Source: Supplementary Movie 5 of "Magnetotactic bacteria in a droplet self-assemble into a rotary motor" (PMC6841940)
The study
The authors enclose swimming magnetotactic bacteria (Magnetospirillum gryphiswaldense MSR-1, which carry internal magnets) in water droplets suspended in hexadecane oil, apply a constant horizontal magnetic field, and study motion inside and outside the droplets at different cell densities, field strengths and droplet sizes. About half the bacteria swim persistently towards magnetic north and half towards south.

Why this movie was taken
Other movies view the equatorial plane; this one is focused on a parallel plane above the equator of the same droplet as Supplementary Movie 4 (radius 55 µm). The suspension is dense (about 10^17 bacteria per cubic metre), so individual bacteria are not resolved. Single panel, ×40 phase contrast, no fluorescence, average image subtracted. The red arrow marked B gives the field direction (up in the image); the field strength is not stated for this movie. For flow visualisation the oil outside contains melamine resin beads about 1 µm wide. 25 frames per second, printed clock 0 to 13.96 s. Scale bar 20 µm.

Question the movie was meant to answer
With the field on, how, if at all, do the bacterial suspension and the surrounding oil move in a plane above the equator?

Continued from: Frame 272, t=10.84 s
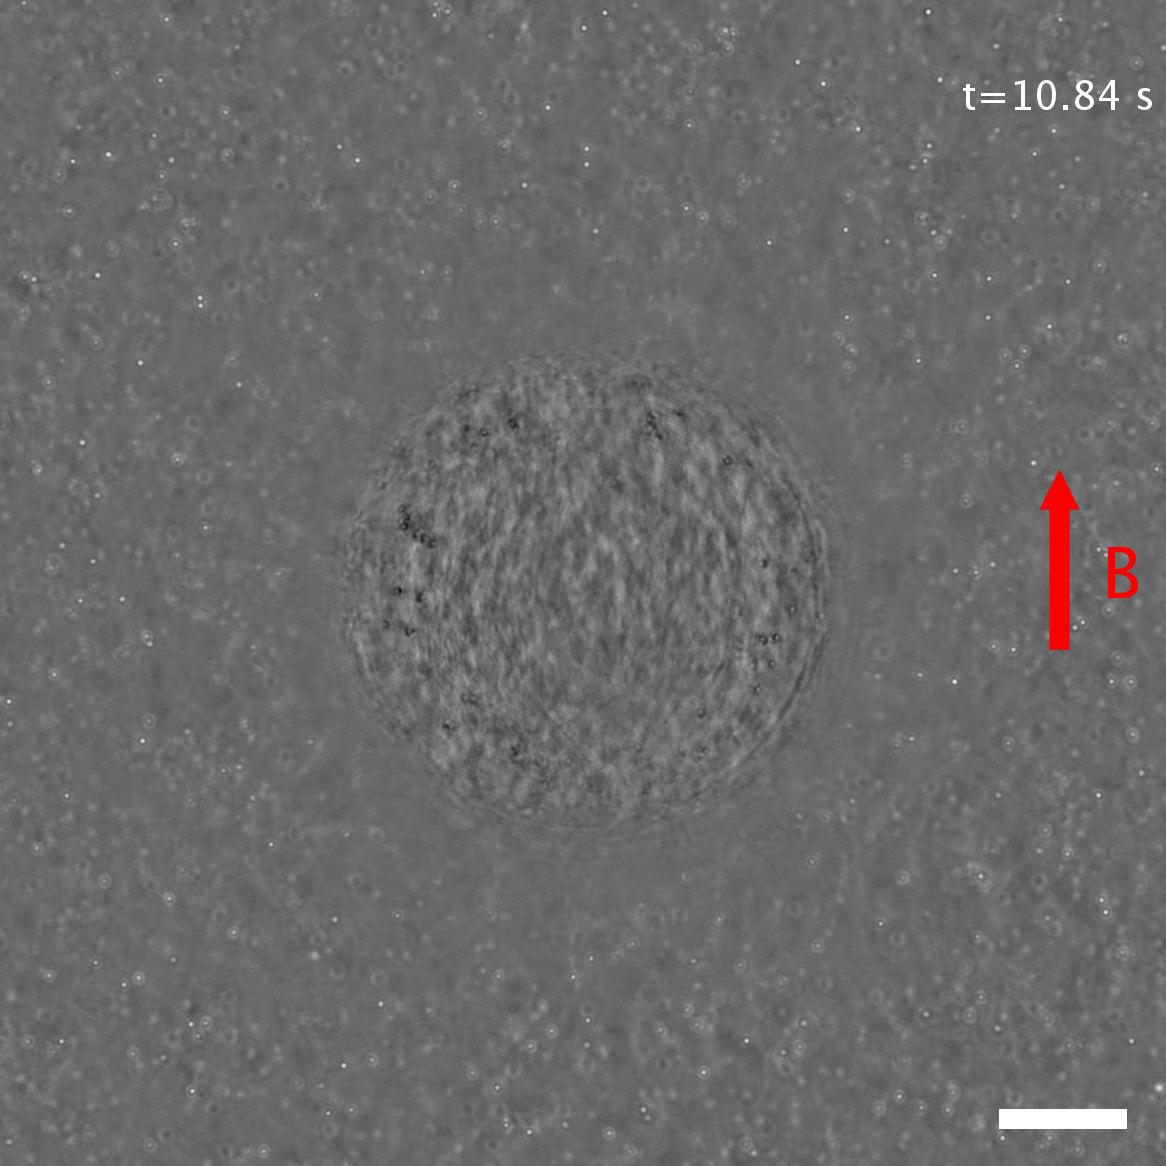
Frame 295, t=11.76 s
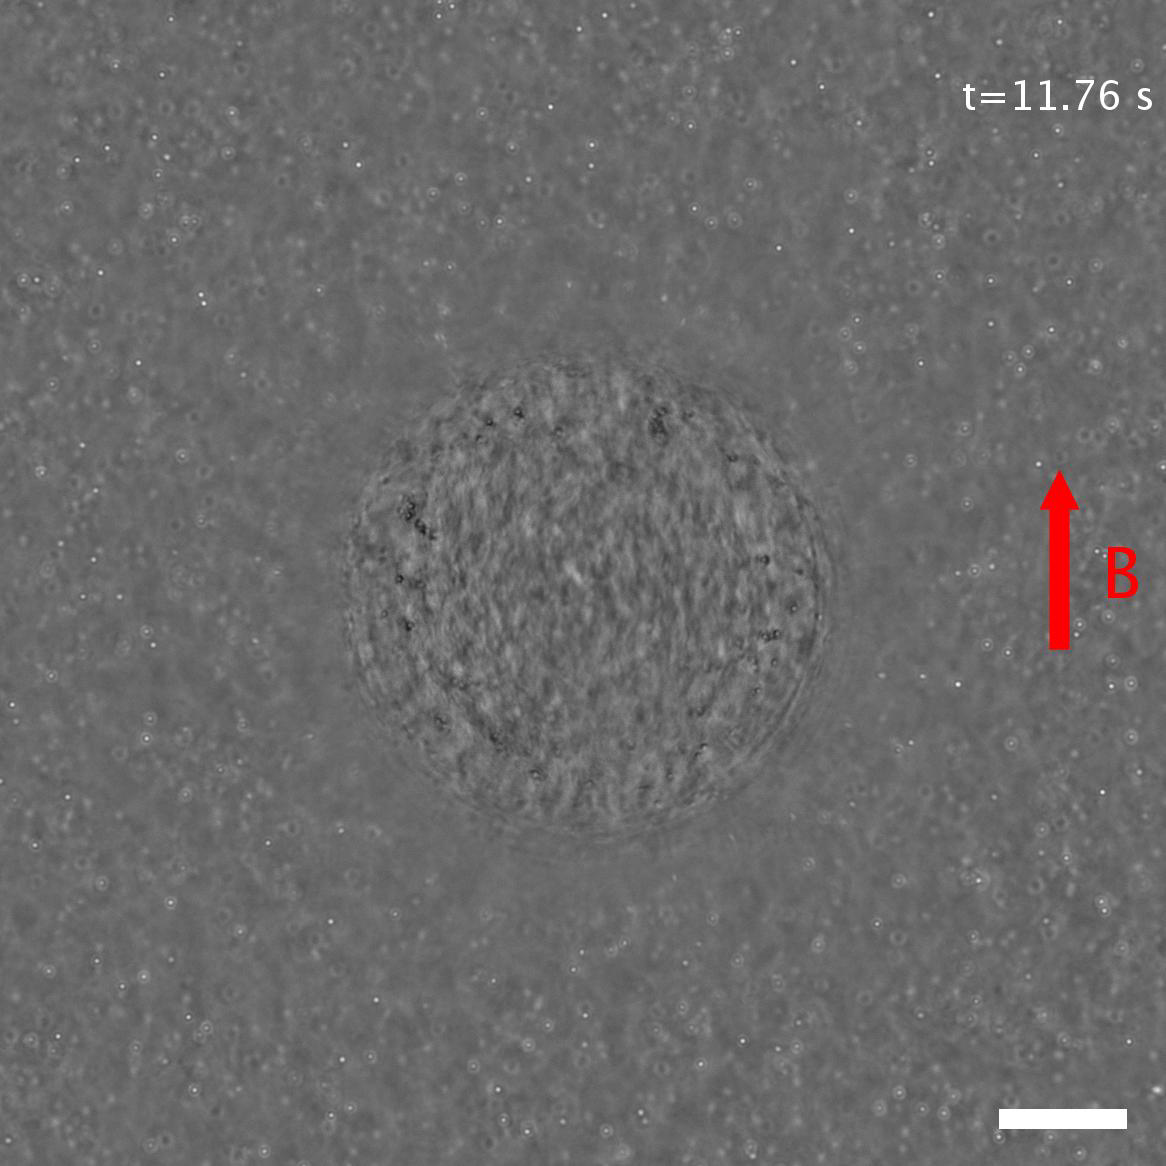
The suspension still powers the clockwise circulation with its usual lopsidedness. In 0.92 s, isolated western specks climb 1–2 µm north, northwestern ones go nearly 2 µm north-east around the bend, and a southern clump travels about 3 µm north-west along the wall. Northern specks slide just over 1 µm east, northeastern ones less, and the eastern group shifts by only about half a micron. Both ends of the western clump now rise by about 1 µm, so its earlier distortions were not progressive shearing.

In the oil, beads beyond the northern end move 1–1.5 µm east, one to the north-east also bending south, while some to the south creep west by about 1 µm. Averaged around the droplet, oil 40–75 µm from its axis circulates clockwise at about 0.7 µm/s, a large fraction of the roughly 1 µm/s of the rim specks. Such strong entrainment all the way round is compatible with a net torque on the oil but does not prove it.

The core turns faster in angle than its edge: its grain circulates at about 0.06 radians per second, its slowest so far, while 1 µm/s at the rim amounts to only about 0.03. The droplet is therefore not turning as one rigid ball.

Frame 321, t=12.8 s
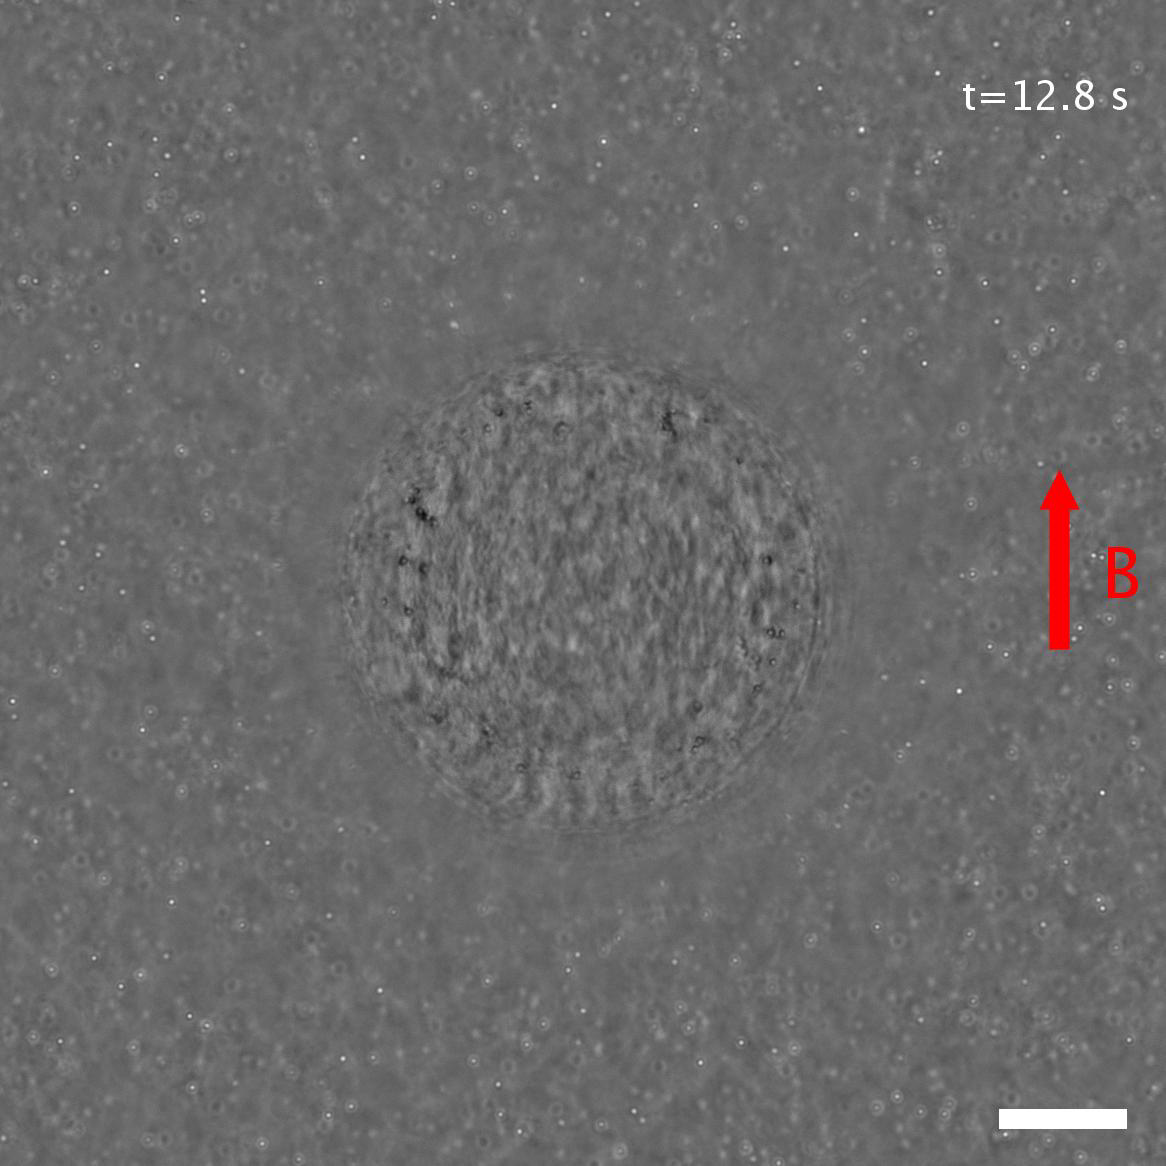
The suspension continues to drive the clockwise flow above the equator at an almost unchanged pace, the core's grain turning at just under 0.09 radians per second. In 1.04 s, isolated western specks climb about 2.5 µm north and the western clump nearly 2 µm, while a southern speck travels about 2.5 µm west along the wall. Northwestern specks round the bend by almost 2 µm, northern and northeastern ones go about 1 µm east, and the eastern group shifts less than 1 µm without moving clearly south. The oil still follows: beads beyond the northern end drift 1–1.5 µm east, one west of the droplet about 1 µm north and one to the east about 1 µm south.

The companion of a western speck, faint at 11.76 s, is sharp again, which would fit tracers at slightly different depths moving in and out of focus.

Along the southern wall, comb-like striations roughly parallel to the field look clear. South-swimmers crowded end-on against the interface could produce them. Their average contrast has hardly changed during the movie, but individual striations lose their pattern within about 0.2 s, so any crowd at the wall is continually renewed; average subtraction would hide a motionless layer. They show no consistent tilt against the rotation.

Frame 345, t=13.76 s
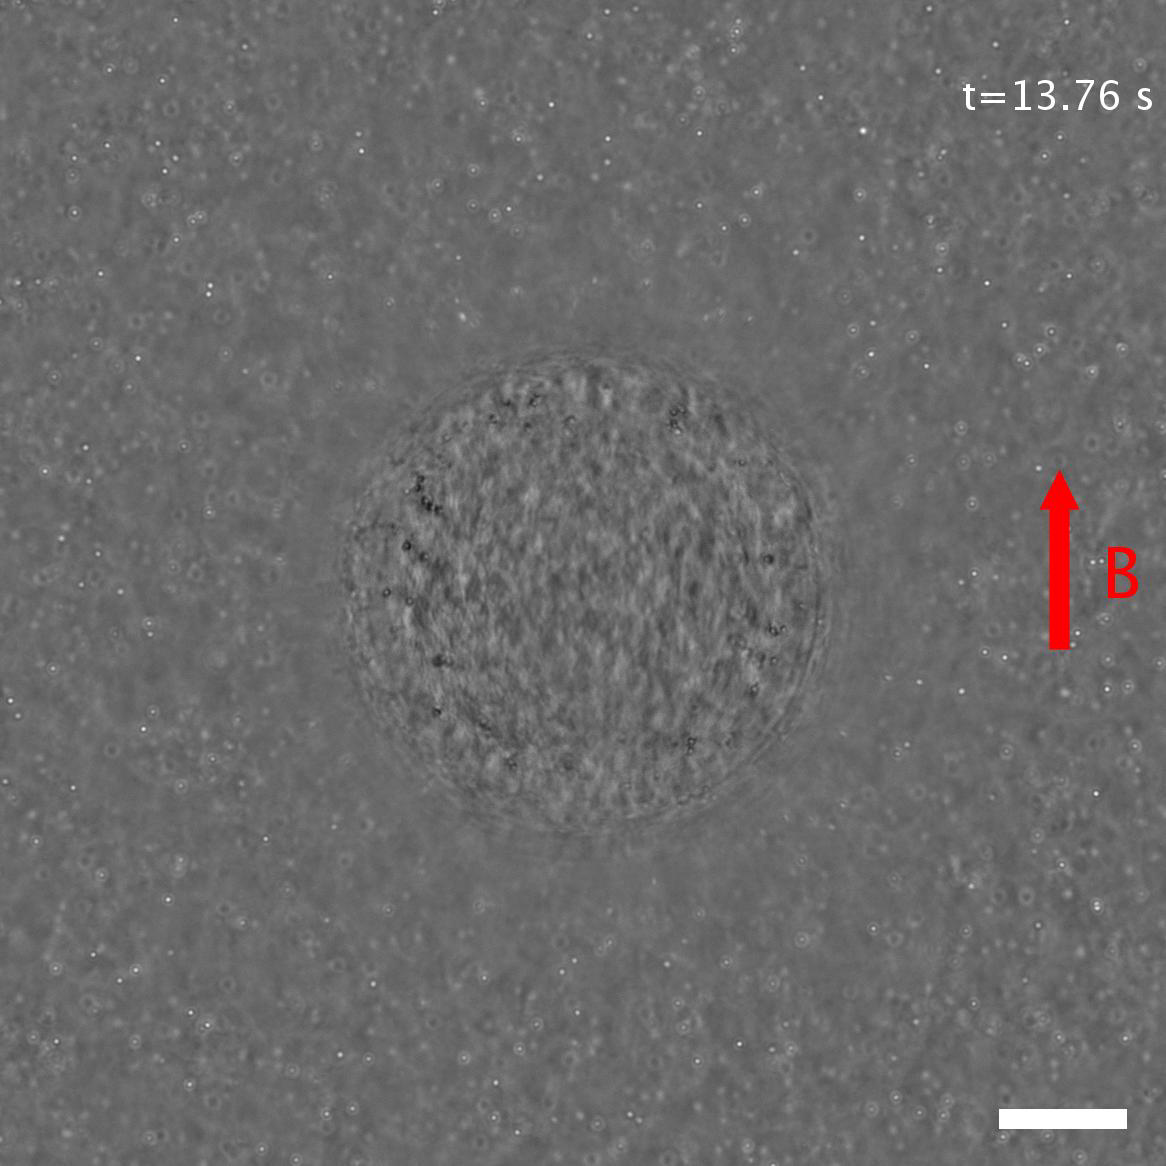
The suspension drives the clockwise circulation almost to the end of the movie, so the field-aligned swimmers sustain one collective flow for nearly 14 s. In 0.96 s an isolated western speck climbs about 2.4 µm north, northern specks slide 1.3–1.6 µm east and southern ones 1–1.5 µm west, while eastern specks almost stand still. Beads north and north-west of the droplet drift about 1 µm east, so the oil above the equatorial plane still turns with it. The core's grain turns the same way at about 0.09 radians per second.

Several specks near both poles also move about 1–1.5 µm north, and the core drifts north at about 1 µm/s, so the added northward motion is real and not confined to the wall. With the outline fixed, a slightly tilted rotation axis could explain it, but tilt would require an equal southward motion below the equator. An excess of north-swimmers in this plane, with a return flow elsewhere, is an alternative; neither can be tested from one plane.

The grain stays mostly field-aligned, and the southern striations look weaker in this frame only as part of their usual rapid flicker, so they reveal no lasting wall-tilted layer. The torque mechanism and the choice of clockwise remain unresolved here.

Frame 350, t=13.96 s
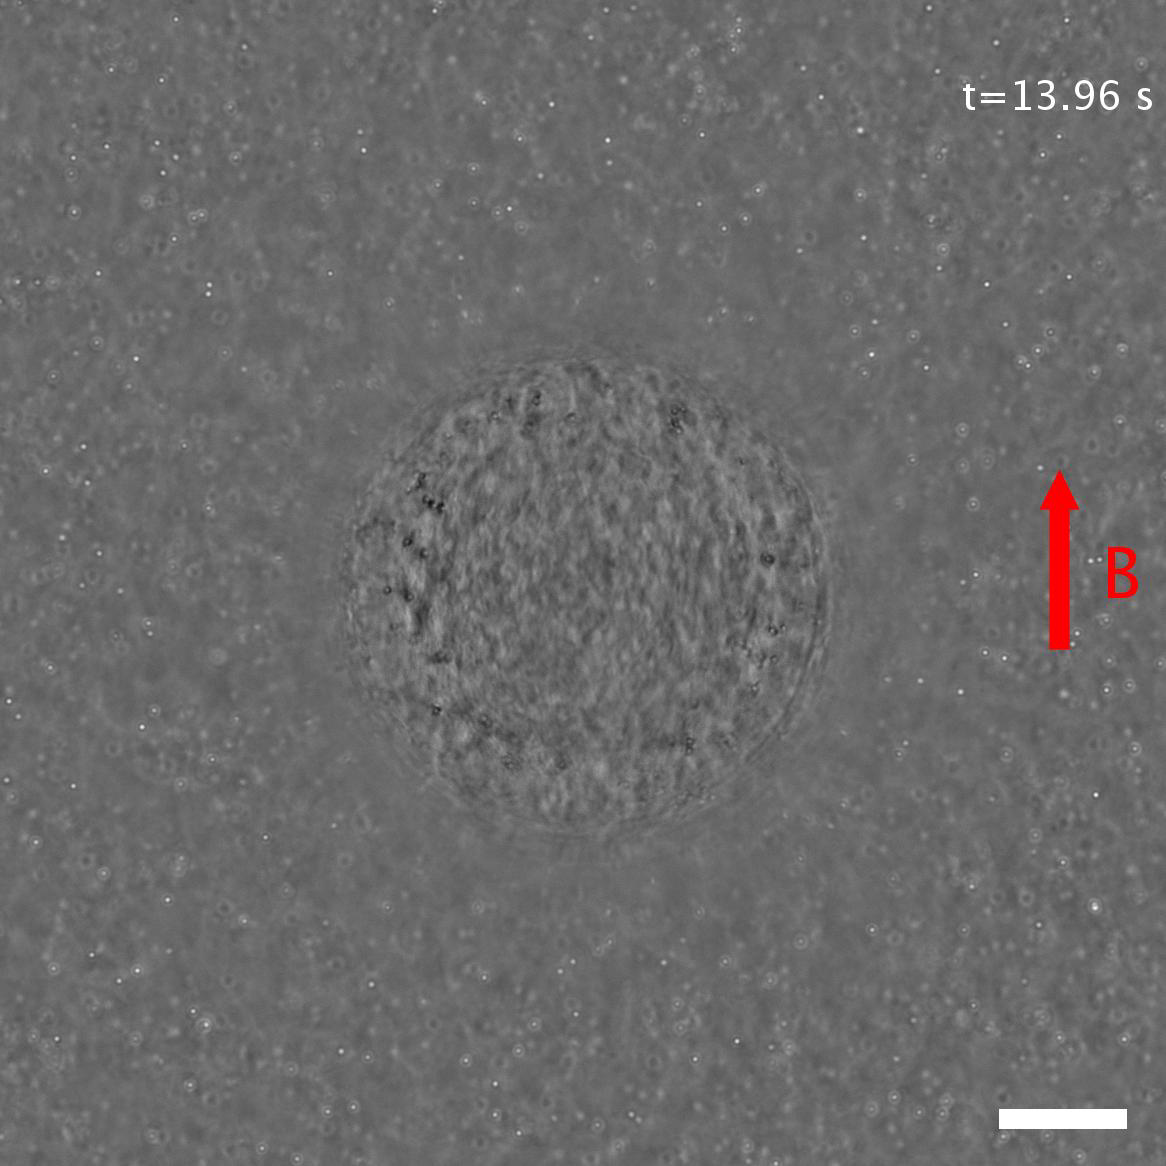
The suspension's drive does not let up in the last 0.2 s. An isolated western speck climbs another 0.5–0.7 µm north, in keeping with its usual pace, while a neighbour gains slightly less and the eastern specks stay put. Most other rim specks and oil beads shift too little to read singly over so short an interval, but about three quarters of the nearby oil beads taken together still move clockwise.

The contrast in speeds is informative: the field-aligned grain loses about half its pattern within 80 ms and most of it within 0.2–0.3 s, yet the tracers move less than 1 µm over the whole interval. Cells swimming at the roughly 40 µm/s reported for MSR-1 (PMC9365388) would cover about a body length in 0.1 s, so rapid swimming in both directions probably scrambles the grain, while the slow circulation is the small net flow left after most opposing thrusts cancel.

The movie therefore supports a sustained clockwise flow of the bacterial core, the droplet's boundary and the oil above the equator, but leaves the origin of the torque open.

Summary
The droplet holds a dense suspension of MSR-1, whose magnetosome chains turn each cell along the field while flagella supply the thrust. Swimming in both directions probably makes most thrusts cancel, leaving a small net flow. By 1.16 s core and boundary are already circulating clockwise in this view, and they continue to 13.96 s without a stop or reversal. The core's field-aligned grain drifts round at about 0.09 radians per second, one turn in roughly 70 s, with a northward motion of about 1.3 µm/s added. One western clump travels about 28 µm north over the movie, roughly 2 µm/s, changing shape but staying together. Specks at the northern end go east and those at the southern end west, while eastern specks stay almost in place. The oil turns the same way on every side, at about 1.1 µm/s just outside the droplet and 0.3 µm/s beyond 85 µm from its axis. The grain loses about half its pattern within 80 ms, consistent with rapid swimming under magnetic alignment. Sustained turning of the oil suggests an external torque, probably magnetic torque on cells tilted by the wall, but no tilt was resolved.

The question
Answered for direction. In this plane above the equator the bacterial core, the boundary and the surrounding oil all circulate clockwise. Comparing 0, 4.24, 8.08, 10.84 and 13.96 s shows the boundary best, as the western clump climbs steadily. The core is hard to follow by eye, but its averaged grain drift is clockwise in every interval, with no counter-rotating layer. Opposite oil motion on opposite sides and nearly still distant beads exclude stage drift. The rotation is uneven: its centre is displaced about 15 µm east of the droplet's centre, and speeds fall toward the western wall. Without a field-off or field-reversed sequence, this movie alone cannot show that the field causes the flow. Companion movies do: at the equator of this droplet there is no coherent rotation before the field is applied and clockwise rotation after it, and in another droplet reversing the field reverses the rotation.

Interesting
First, the circulation is lopsided: western specks move about 2 µm/s while eastern ones stall, and the core shows the same northward addition, so speck depth alone does not explain it. I am confident of the asymmetry but not of its cause. A tilted axis predicts an equal southward motion below the equator, which the companion movie of that plane does not show, though it was recorded separately. An excess of north-swimmers in this plane is a guess. Simultaneous three-dimensional tracking would separate these.

Second, the direction never switches here, although a round droplet and straight field do not favour clockwise. Chiral swimming near the interface might bias it, but handedness alone should give the same sense for either field direction. The reversal of rotation with the field, and the one droplet described as turning anticlockwise among many turning clockwise, suggest it is not the sole cause. Repeated switching from rest in many droplets would test what selects the sense.

Third, field-parallel striations line the southern wall throughout. Their contrast is steady from second to second, but their pattern is largely lost within 0.2–0.3 s. South-swimmers might form a continually renewed wall layer; confidence is low. A bright band beside them fades gradually, which focus drift or average subtraction could produce. Sparse fluorescent cells imaged confocally would reveal wall density and tilt.

